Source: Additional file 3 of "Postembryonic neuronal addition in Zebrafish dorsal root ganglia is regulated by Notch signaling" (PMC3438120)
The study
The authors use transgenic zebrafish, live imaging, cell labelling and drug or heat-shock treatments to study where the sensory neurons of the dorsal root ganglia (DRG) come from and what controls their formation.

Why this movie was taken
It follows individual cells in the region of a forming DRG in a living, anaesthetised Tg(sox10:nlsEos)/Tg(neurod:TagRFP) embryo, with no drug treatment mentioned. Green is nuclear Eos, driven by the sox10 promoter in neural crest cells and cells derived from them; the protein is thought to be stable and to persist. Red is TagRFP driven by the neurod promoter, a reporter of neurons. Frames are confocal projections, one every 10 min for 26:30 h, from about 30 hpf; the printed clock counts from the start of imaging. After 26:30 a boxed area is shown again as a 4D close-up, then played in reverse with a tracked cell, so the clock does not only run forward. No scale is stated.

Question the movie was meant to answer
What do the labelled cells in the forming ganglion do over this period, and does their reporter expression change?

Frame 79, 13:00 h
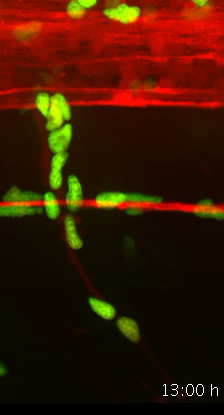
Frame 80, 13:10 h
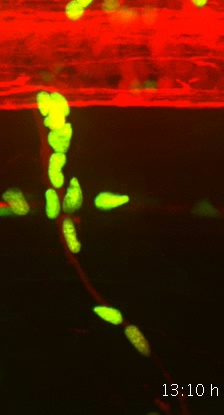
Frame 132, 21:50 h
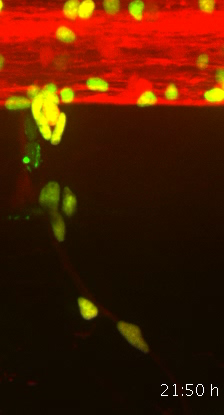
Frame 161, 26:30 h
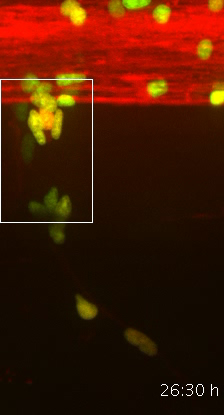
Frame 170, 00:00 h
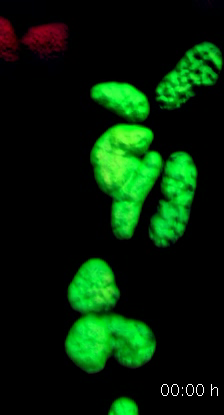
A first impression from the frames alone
An engulfed body stays whole for hours, breaks up as its presumed host divides, and the debris stays with one daughter. Seen: the compact Eos-positive sphere keeps a similar smooth outline beside the faint nucleus from about 17:10 to 20:30. The faint nucleus rounds up by 20:50 and two faint nuclei stand there at 21:10. The sphere then sheds pieces, is specks by 22:10-22:40 and is nearly gone by about 24:00. The specks lie with the lower nucleus, and both nuclei survive. Inference: a glial cell may divide while carrying a corpse, with mitosis or its exit coinciding with phagosome break-up and unequal inheritance of the cargo. One event, so the timing may be chance, and no host membrane is labelled.

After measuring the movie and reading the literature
Root cell divides carrying a neighbour's remnant
In one event beside a forming sensory ganglion, a dim cell appears to carry a bright cell remnant through its own division and leave it with one daughter, but the remnant was already shrinking and shedding specks before the division began.

What cannot be settled comes first. No membrane, lysosome or lineage label is present, and there is one dividing host, so engulfment and host identity are inferences and no cause can be tested.

What is seen is one event. A bright round remnant leaves the ganglion cluster at about 17:00-17:30 and settles against one faint nucleus on the motor root. The two then move together: their vertical steps correlate at 0.99 over 14 steps, against 0.32-0.38 for other nearby structures, and 0.97 after drift is subtracted. The faint nucleus rounds up at 20:50-21:00, separates at 21:10, and gives two lasting nuclei with about half the signal each. The host division is therefore well supported.

All visible debris stays with one daughter in the 7 usable frames sampled after division. Counted frame by frame, specks are 58 on one side and 1 on the other, but these are repeated views of one event.

The proposed tie between mitosis and break-up is not supported as a beginning. The remnant shrinks from 103 to 59 px before the host rounds, specks appear up to an hour earlier, and the same line predicts its size just after division. A core passes through mitosis and fragments at about 22:00-22:20. Against a perfectly even course, the core falls somewhat below its diameter trend after division at high thresholds, so a modest late effect remains possible. A second remnant near the lateral line shrinks at a similar rate and disappears with no division seen beside it, but its host is unidentified, so it is a weak comparison of one.

The simplest reading is that a root cell was already digesting a remnant when it divided. One large body cannot easily be shared, so one-sided inheritance needs no special mechanism; in cultured macrophage-like cells, a single phagosome likewise goes to one daughter. Position and timing suggest motor exit point glia, which appear and divide on the root at about 48-56 hpf, although this cell is visible slightly earlier and a crest-derived glial precursor is not excluded. Crest cells are reported to clear debris until 36 hpf, and ganglion glia to clear dead neurons.

The source paper's searched text does not mention the event, and Figure 2, which shows this movie, uses only frames outside it. The other movies cannot test it. What is left as new is a single example, worth repeating with membrane and lysosome labels in the motor exit point lineage from 46 to 56 hpf.

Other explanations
1. Mitosis or its exit causes break-up (first reader): for, the core fragments about 1-1.5 h after division, and at high thresholds diameter falls a little below trend afterwards. Against, shrinkage and specks began before rounding and area shows no step at division. As the start of break-up under 5%; as a late accelerator about 12%, untested with one host.
2. An unlabelled macrophage holds the sphere beside the dividing cell: for, no membrane label. Against, 0.97 drift-corrected co-movement, and specks covering one daughter's outline. 11%.
3. Sphere attached outside the cell: for, it protrudes beyond the nuclear outline. Against, dispersal into specks that vanish. 6%.
4. Two faint cells overlapped before 20:50: against, one stable nucleus, rounding, and a symmetric pair with about half the signal each. 2%.
5. Sphere is a piece of the host nucleus: against, it leaves the bright cluster and is saturated while the host is faint. Under 2%.
6. Host is a crest-derived glial precursor, not MEP glia: for, diluted old Eos would also be faint, and the cell appears a little early. 35-40%, untested.

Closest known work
Nearest, PMC2535564 (passages read): macrophage-like cells dividing with ingested yeast or beads; beads sort by chance, and cargo gathered in one phagosome goes to one daughter. Same: one daughter gets all. Differs: cultured cells, microbes and beads.
PMC7886336 and PMC4181976 (passages read): one MEP glia progenitor leaves the cord at about 48-56 hpf and divides on the motor root. Same: place, approximate time, division. Differs: no corpse uptake in the passages retrieved.
PMC10562931 (passages read), a review citing Zhu et al. 2019 (not opened): migrating crest cells in zebrafish engulf debris until 36 hpf. Differs: here 47-54 hpf and a dividing host.
PMC8060502 (passages read): review citing Wu et al. 2009, satellite glia clear dead neurons in developing ganglia.
PMC11581207 (passages read): C. elegans blastomeres engulf and degrade polar bodies; inheritance at division not in the passages returned.
PMC4922577 (abstract opening only): corpse processing in fly follicle cells.
Left as new: one living-embryo example of a likely root glial progenitor dividing with a partly digested remnant.

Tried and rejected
Mitosis as the start of break-up: rejected by the area trend and by specks before rounding. Total remnant brightness: unusable, saturated. Low-threshold speck counts: also pick up nuclear texture (non-zero after frame 150), so only signal above 100 grey levels was used. Automatic tracking of the second remnant in a check picked neighbouring nuclei and was redone in a check. Sphere fit at threshold 100 fails when host and sphere merge. Fast loss of red from the second remnant (143 to 39 between frames 103 and 106) was not pursued: the red channel mixes sources and shows compression ringing.

